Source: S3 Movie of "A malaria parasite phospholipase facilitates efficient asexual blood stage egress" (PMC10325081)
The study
The authors study how Plasmodium falciparum blood-stage parasites leave human red blood cells (RBCs), and test what the phospholipase LCAT does by deleting its gene conditionally with rapamycin (RAP) in the line LCAT:2loxPint.

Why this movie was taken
It compares RBC membrane poration in the two groups, mixed in one chamber. Mature schizonts were held with the reversible egress blocker C2, washed, and filmed live at 37°C with E64, a cysteine protease inhibitor that blocks RBC membrane rupture. Blue: Hoechst (DNA), marking RAP-treated (LCAT-null) schizonts; mock-treated controls are unstained. Green: fluorescent phalloidin in the medium, which binds F-actin of the RBC cytoskeleton if it can get through the RBC membrane. Layout, judged from the frames: left, transmitted light (probably DIC) with blue; right, green with blue. Wide-field, 100× objective. Printed clock 00:00 to 13:30 (read as min:s), 163 frames, so about 5 s apart. Scale bar 10 µm.

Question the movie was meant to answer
Does phalloidin label RBCs holding LCAT-null and control schizonts, when, and do the two groups differ?

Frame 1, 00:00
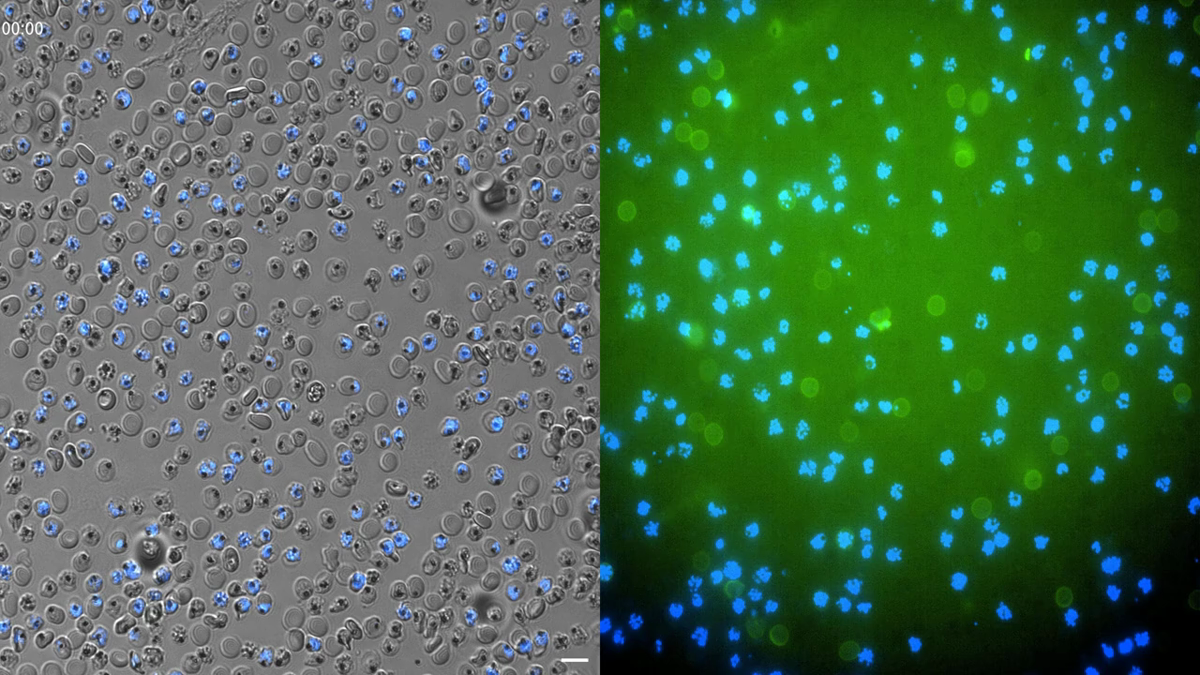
Each mature schizont packs daughter merozoites inside a parasitophorous vacuole, which itself lies inside a human RBC, so the parasites must breach two membranes to leave. From other work, parasite kinase PKG triggers release of the protease SUB1. The vacuole membrane then ruptures, the RBC membrane becomes leaky, and cysteine protease activity helps dismantle the RBC cytoskeleton before the membrane bursts [PMC8167364]. C2 reversibly inhibits PKG, so washing it out starts the schizonts roughly together, while E64 should stall them after poration but before rupture. Phalloidin cannot cross an intact membrane, so a labelled RBC cytoskeleton reports holes large enough to admit it. The experiment asks whether schizonts lacking LCAT, a phospholipase, still open such holes, and when.

At the start, nearly all Hoechst-stained LCAT-null schizonts (about 180 in the field) still exclude phalloidin: their DNA forms tight, lobed clusters of merozoite nuclei without a surrounding ring. Unstained schizonts with dark pigment and granular contents are at least as numerous, alongside smooth, apparently uninfected RBCs. A few dozen RBCs already carry phalloidin, mostly without Hoechst. In transmitted light, many of these have lost the RBC body and show discrete merozoites, so they had probably porated before filming, including a handful of LCAT-null cells. Others are empty outlines, probably ghosts. A rim without Hoechst is therefore not automatically a control parasite.

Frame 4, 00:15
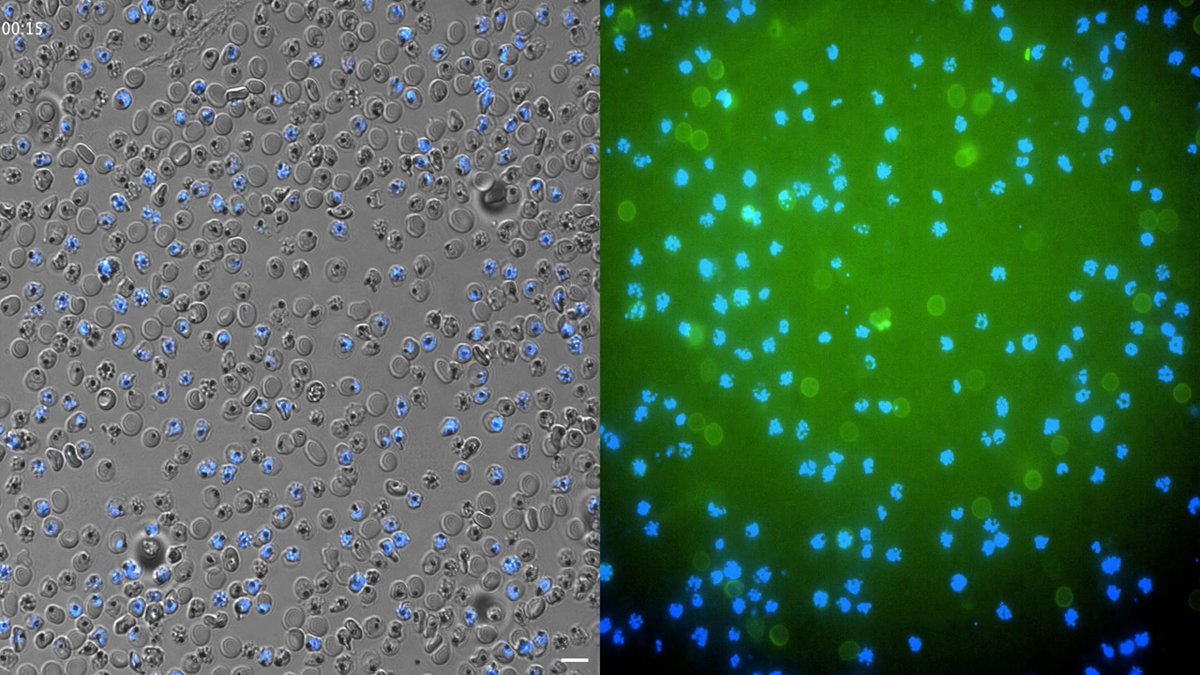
Neither group visibly porates in these first 15 s. No RBC gains a phalloidin rim, and the LCAT-null nuclei stay in the same compact clusters, with no sign that merozoites have spread out inside their host cells. From other work, schizonts released from a PKG block need minutes for SUB1 to act and the vacuole to open, so most parasites here are probably still working through those earlier steps.

The RBCs labelled at the start keep about the same contrast against the medium, which suggests their membranes opened before filming and phalloidin binding was already near steady state, though 15 s is too short to exclude slow filling. A few of these rims enclose Hoechst-stained nuclei, so early labelling is not confined to unstained cells. Those that hold separate merozoites probably porated by the egress pathway; the empty ones may simply be damaged.

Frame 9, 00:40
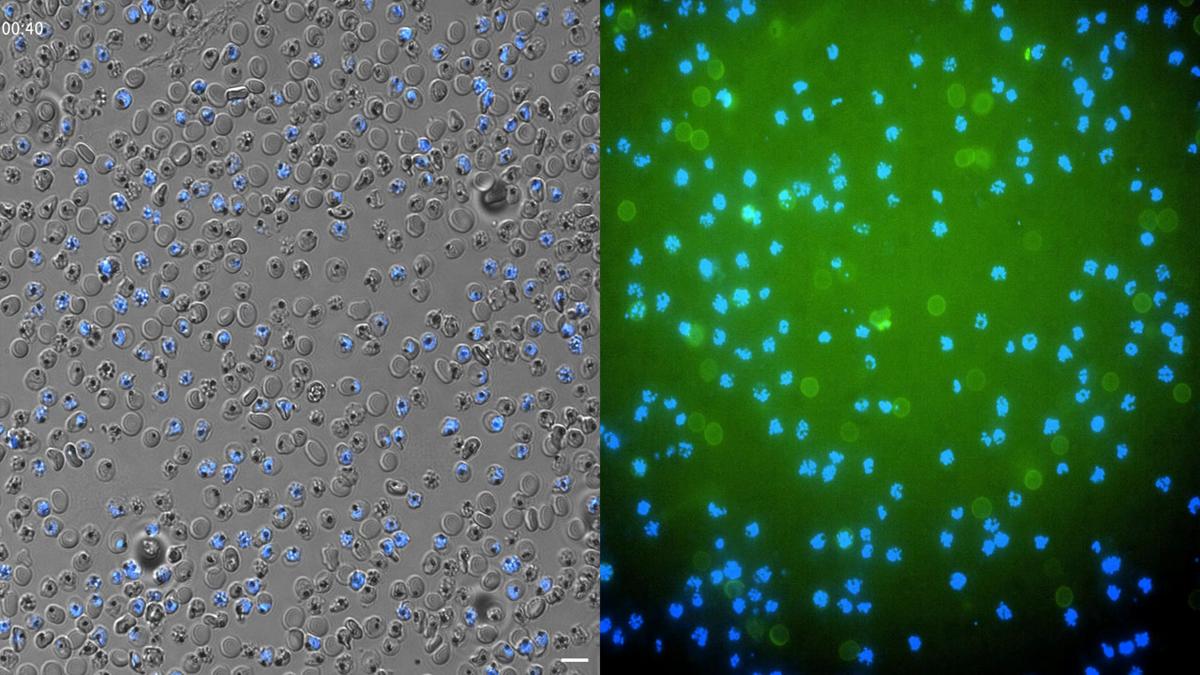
Individual schizonts start to open their vacuoles between 00:15 and 00:40, before phalloidin reports it. In transmitted light, an unstained schizont near the upper right and another at the left lose the smooth shadow of the RBC body, and their contents break up into discrete merozoites. A LCAT-null schizont near the right edge does much the same. From other work, this sudden loss of contrast marks vacuole rupture and coincides with RBC poration [PMC5500368]. No clear phalloidin rim surrounds these cells yet, so the probe has probably not bound enough F-actin to rise above the diffuse signal in the medium.

Most parasites in both groups remain unopened, with compact nuclei or granular contents inside a visible RBC. The RBCs labelled from the start hold their contrast, so they were permeable before filming. A blurred, already labelled body that overlapped a labelled RBC shifts sideways until the two look like neighbours; it is probably a loose, leaky cell or ghost rather than a new opening.

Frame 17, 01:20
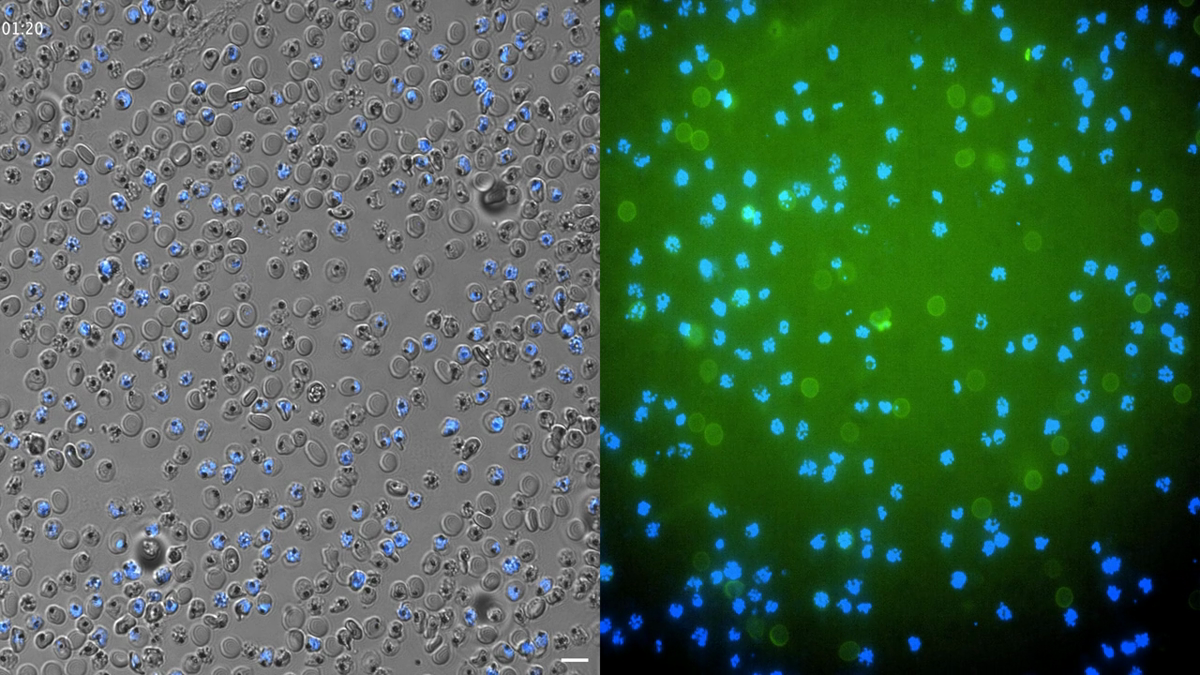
The first RBCs opened during the movie now begin to take up phalloidin. Faint rims emerge between 00:55 and 01:20 around several unstained schizonts whose merozoites had just become distinct, and a weak halo begins around the LCAT-null schizont near the right edge that opened with them. Both groups therefore start porating within about a minute of filming. The weakness of the rims shows that phalloidin fills an opened RBC gradually.

RBCs without a mature schizont also lose their integrity. One smooth RBC in the upper field disappears from transmitted light between 00:40 and 01:00, leaving a small body behind, and then gains a faint rim. Another smooth, apparently uninfected RBC at the left fades between 01:00 and 01:20. This is probably haemolysis with loss of haemoglobin, perhaps from handling, illumination or material from neighbours, so a new rim without Hoechst need not mean control egress.

Most LCAT-null schizonts keep tight nuclear clusters and exclude the probe. The loose labelled body drifts clear of the RBC it overlapped but stays blurred, probably floating above the settled layer.

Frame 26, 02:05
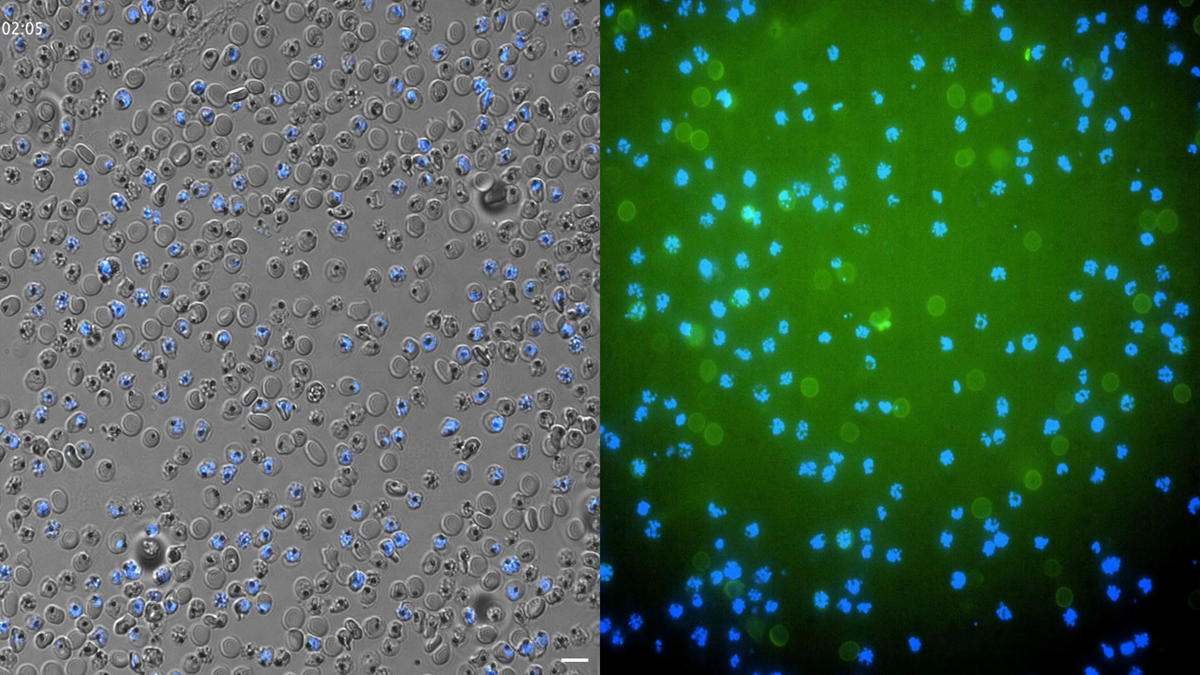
Poration continues slowly in both groups. Two LCAT-null schizonts near the right edge now carry weak phalloidin around their nuclei, the lower one on a side where none stood out at 01:20; another toward the lower left is beginning to label. The unstained schizonts that opened in the first minute brighten steadily. LCAT is therefore not strictly required for the RBC membrane to become permeable. The rims are still dim because the probe goes on binding for minutes after the membrane opens.

A faint rim is also visible in the upper field around the RBC that vanished from transmitted light at about 01:00. It held a small Hoechst-positive body rather than a mature schizont, which supports lysis rather than egress.

Most schizonts of either kind still look unopened, with the RBC body visible around a compact parasite. The RBCs labelled from the start keep the same contrast, so they serve as a stable reference. The blurred, leaky body drifts only slightly. Too few cells have opened to compare timing between the groups.

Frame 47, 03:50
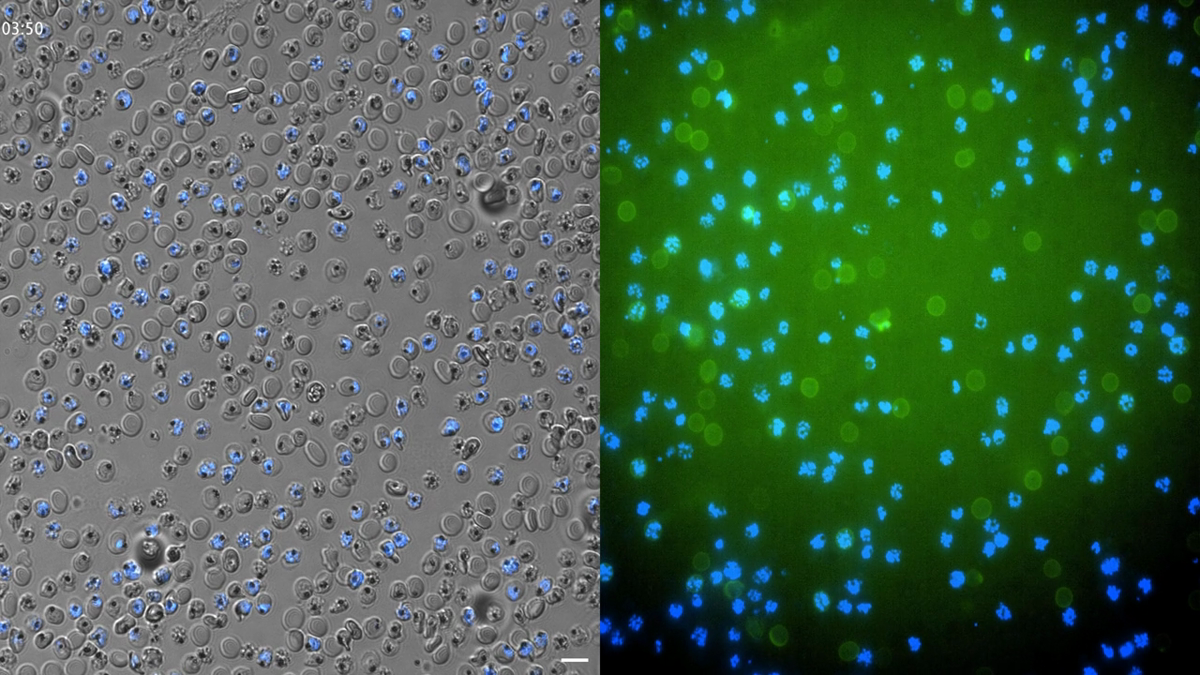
Poration spreads through both groups. From 02:05 to 03:50, about half a dozen further LCAT-null schizonts and about eleven unstained cells with distinct merozoites begin to gain phalloidin. Unstained schizonts also outnumber stained ones in this field, so that excess does not show slower poration without LCAT.

One well-resolved unstained schizont near mid-field shows the order of events. At about 02:35 its RBC shadow vanishes and the parasite becomes a cluster of separate merozoites; a very faint phalloidin signal follows within about half a minute and keeps climbing. Its right-hand neighbour rounds up and opens only at about 03:45, still without a clear rim. Vacuole rupture and the RBC leak thus occur nearly together, while probe binding trails.

A persistent rim emerging at about 03:00 in the upper field encloses a smooth RBC whose body has disappeared, so it probably reports lysis without a mature parasite.

Most LCAT-null cells still exclude the probe. The loose leaky body drifts faster after about 03:00 and comes to overlie a LCAT-null schizont, so that cell's extra brightness at 03:50 is overlap rather than poration.

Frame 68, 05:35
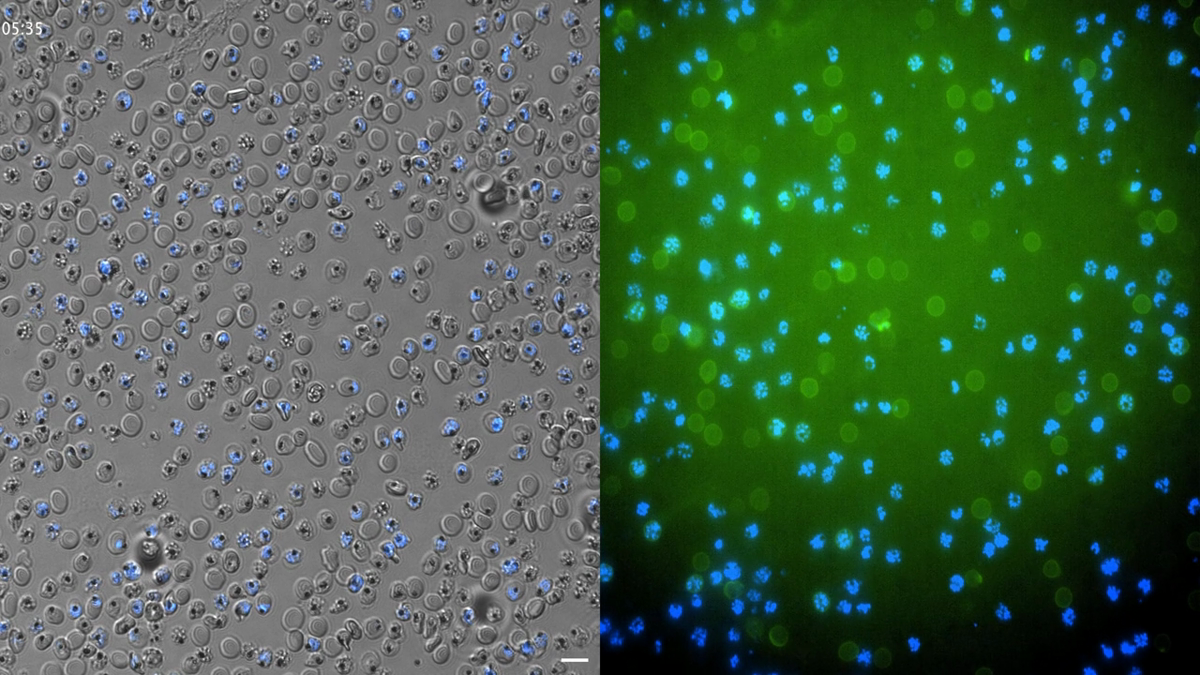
Both groups open more RBCs, at broadly similar rates. About ten further LCAT-null schizonts and thirteen unstained cells holding merozoites begin to label between 03:50 and 05:35. In the unstained mid-field pair, the left cell was already faintly labelled by 03:50 and now brightens; the right one, opened at about 03:45, first shows label at about 04:00 and remains dimmer at 05:35. Their vacuoles opened more than a minute apart. A dim rim here therefore marks a recent opening, and labelling takes minutes even though the structural change is abrupt.

A LCAT-null schizont toward the right, which began to label at about 03:30, now has a clear rim. The LCAT-null schizont that the drifting body covered at 03:50 is also labelled: its RBC shadow disappears at about 04:05, and phalloidin rises from about 04:25, after the body has moved away. That signal is its own.

Many LCAT-null cells still exclude the probe. The leaky body now reaches another stained cell, whose apparent label should be discounted.

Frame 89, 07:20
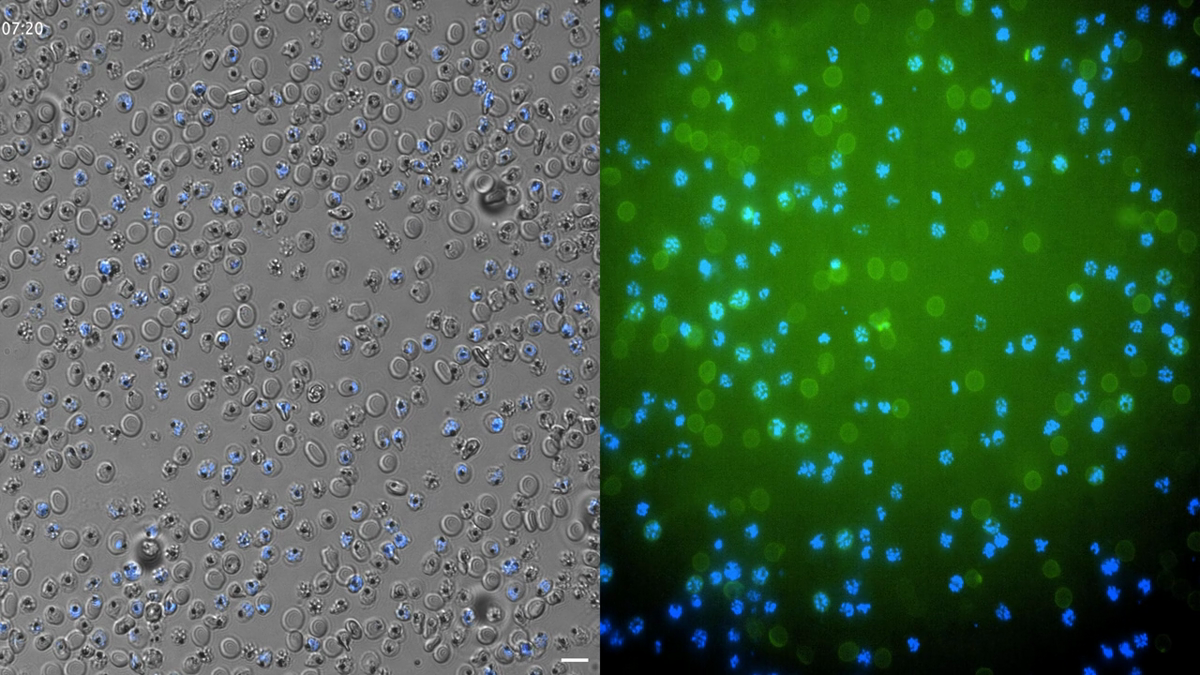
Poration continues one cell at a time, as expected if each parasite reaches vacuole rupture on its own schedule. Between 05:35 and 07:20, about seven more LCAT-null schizonts and fourteen unstained cells with merozoites begin to label. The upper-right LCAT-null schizont that opened at about 04:05 keeps brightening. One beside the bright mid-field clump starts at about 05:35, shortly after its contents separated in transmitted light. These sequences fit egress rather than damage, so LCAT is not strictly required to make the RBC membrane permeable.

RBCs without a mature schizont keep failing too. Some with one small pigmented parasite lose their RBC body and leave that parasite behind, and a smooth RBC next to the mid-field clump fades almost completely by 06:20, with at most a trace of phalloidin. Counting every unstained rim would therefore overstate control poration.

Porated cells, including the mid-field pair, keep rounded outlines around their merozoites, consistent with E64 holding them short of rupture. The leaky body has moved off the stained cell beside it, which shows no rim, confirming overlap there.

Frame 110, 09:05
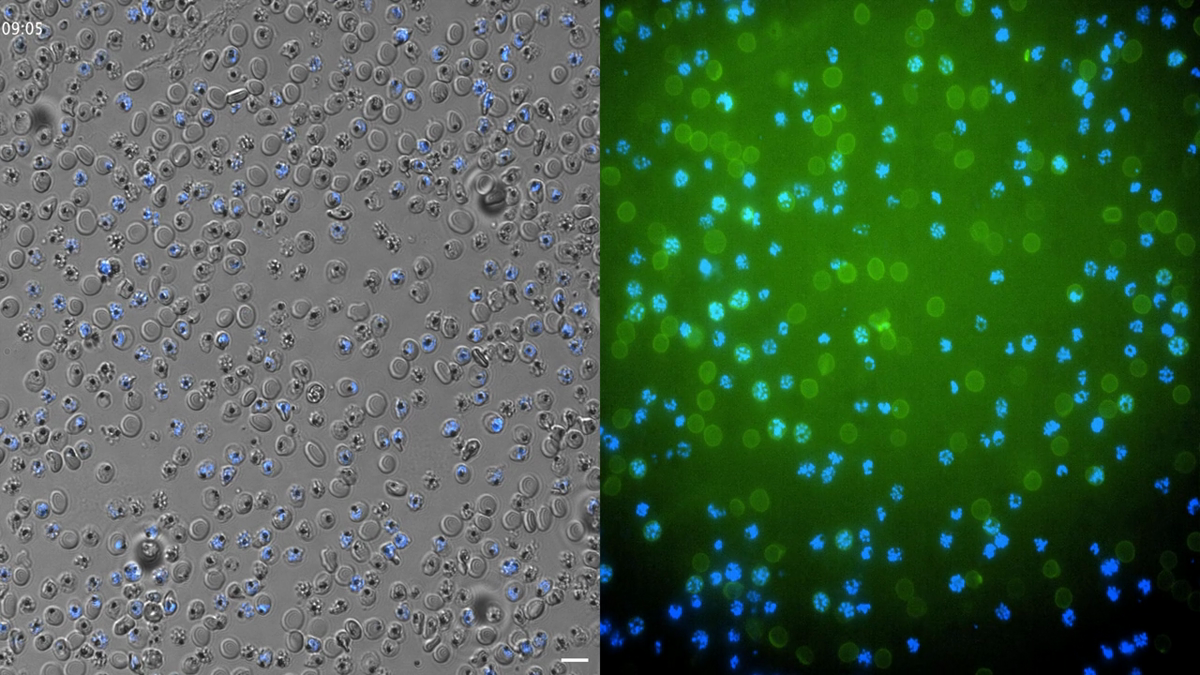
LCAT-null schizonts now open at least as often as controls. From 07:20 to 09:05, about eleven more begin to gain phalloidin, compared with about eight unstained cells holding merozoites. Many Hoechst-stained cells on the left half of the field become porated, with nuclei lying inside a rounded, labelled outline. Any early excess of unstained openings is therefore narrowing. Many other LCAT-null cells still exclude phalloidin and keep a visible RBC body, so they may be delayed, immature, or stopped at an earlier egress step.

Several smooth RBCs also vanish from transmitted light and then fill slowly with phalloidin, adding rims without Hoechst that probably report haemolysis. The RBC beside the mid-field clump that faded by about 06:20 is only now gaining a visible outline, showing how far the probe can lag behind loss of the RBC contents.

Porated RBCs neither burst nor shed merozoites, which fits the E64 block. The loose leaky body slows and sharpens into an RBC-sized rim without Hoechst, so it is probably a permeable RBC or ghost briefly coming into the focal plane, not a new opening.

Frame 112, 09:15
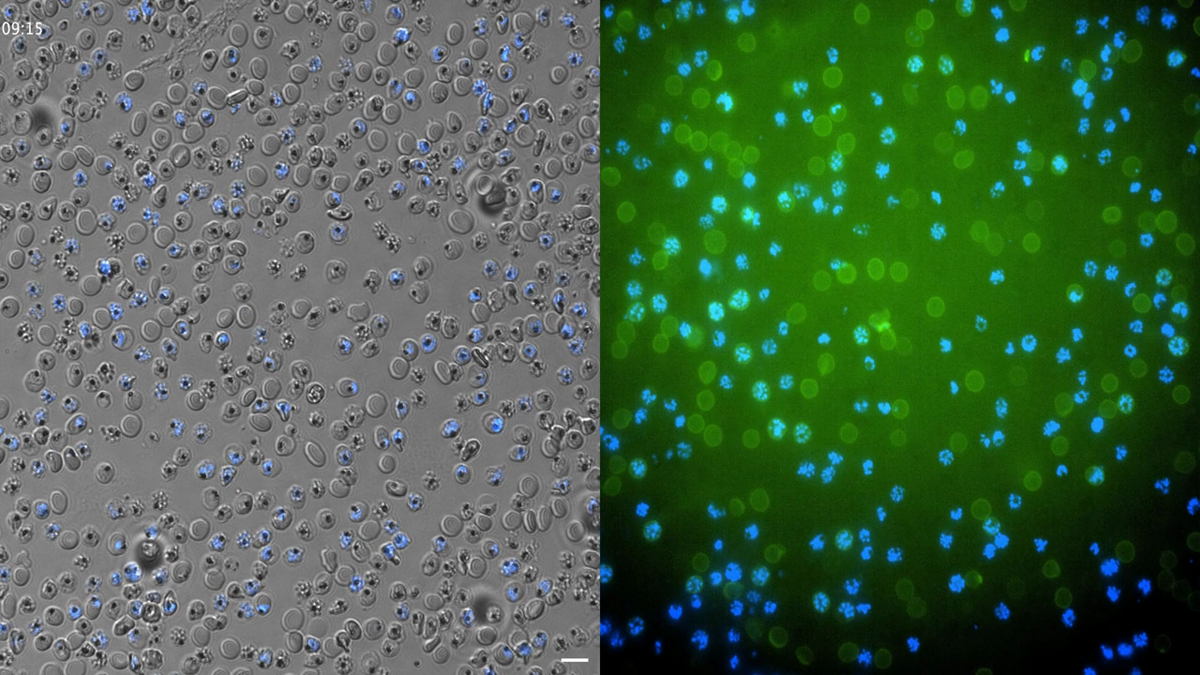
A LCAT-null schizont below mid-field appears to enter the last steps before egress: between 09:05 and 09:15 its angular host RBC begins to round up around the parasite. From other work, rounding of the vacuole precedes its rupture [PMC11731718]; here the outer cell outline changes, with no distinct phalloidin rim. This suggests that LCAT-null parasites can progress normally at least to this stage, but late in the movie.

Phalloidin changes little in 10 s because each opened RBC takes minutes to fill. The weak rim beside the bright mid-field clump surrounds the smooth RBC that faded by about 06:20 and is still filling, so it is neither a fresh opening nor a control parasite. At the left, a very faint outline may be emerging around an unstained schizont whose merozoites are becoming distinct, a better candidate for control poration.

Already porated LCAT-null cells keep their nuclei inside rounded, intact outlines. The interval is too short to bear on a difference between groups.

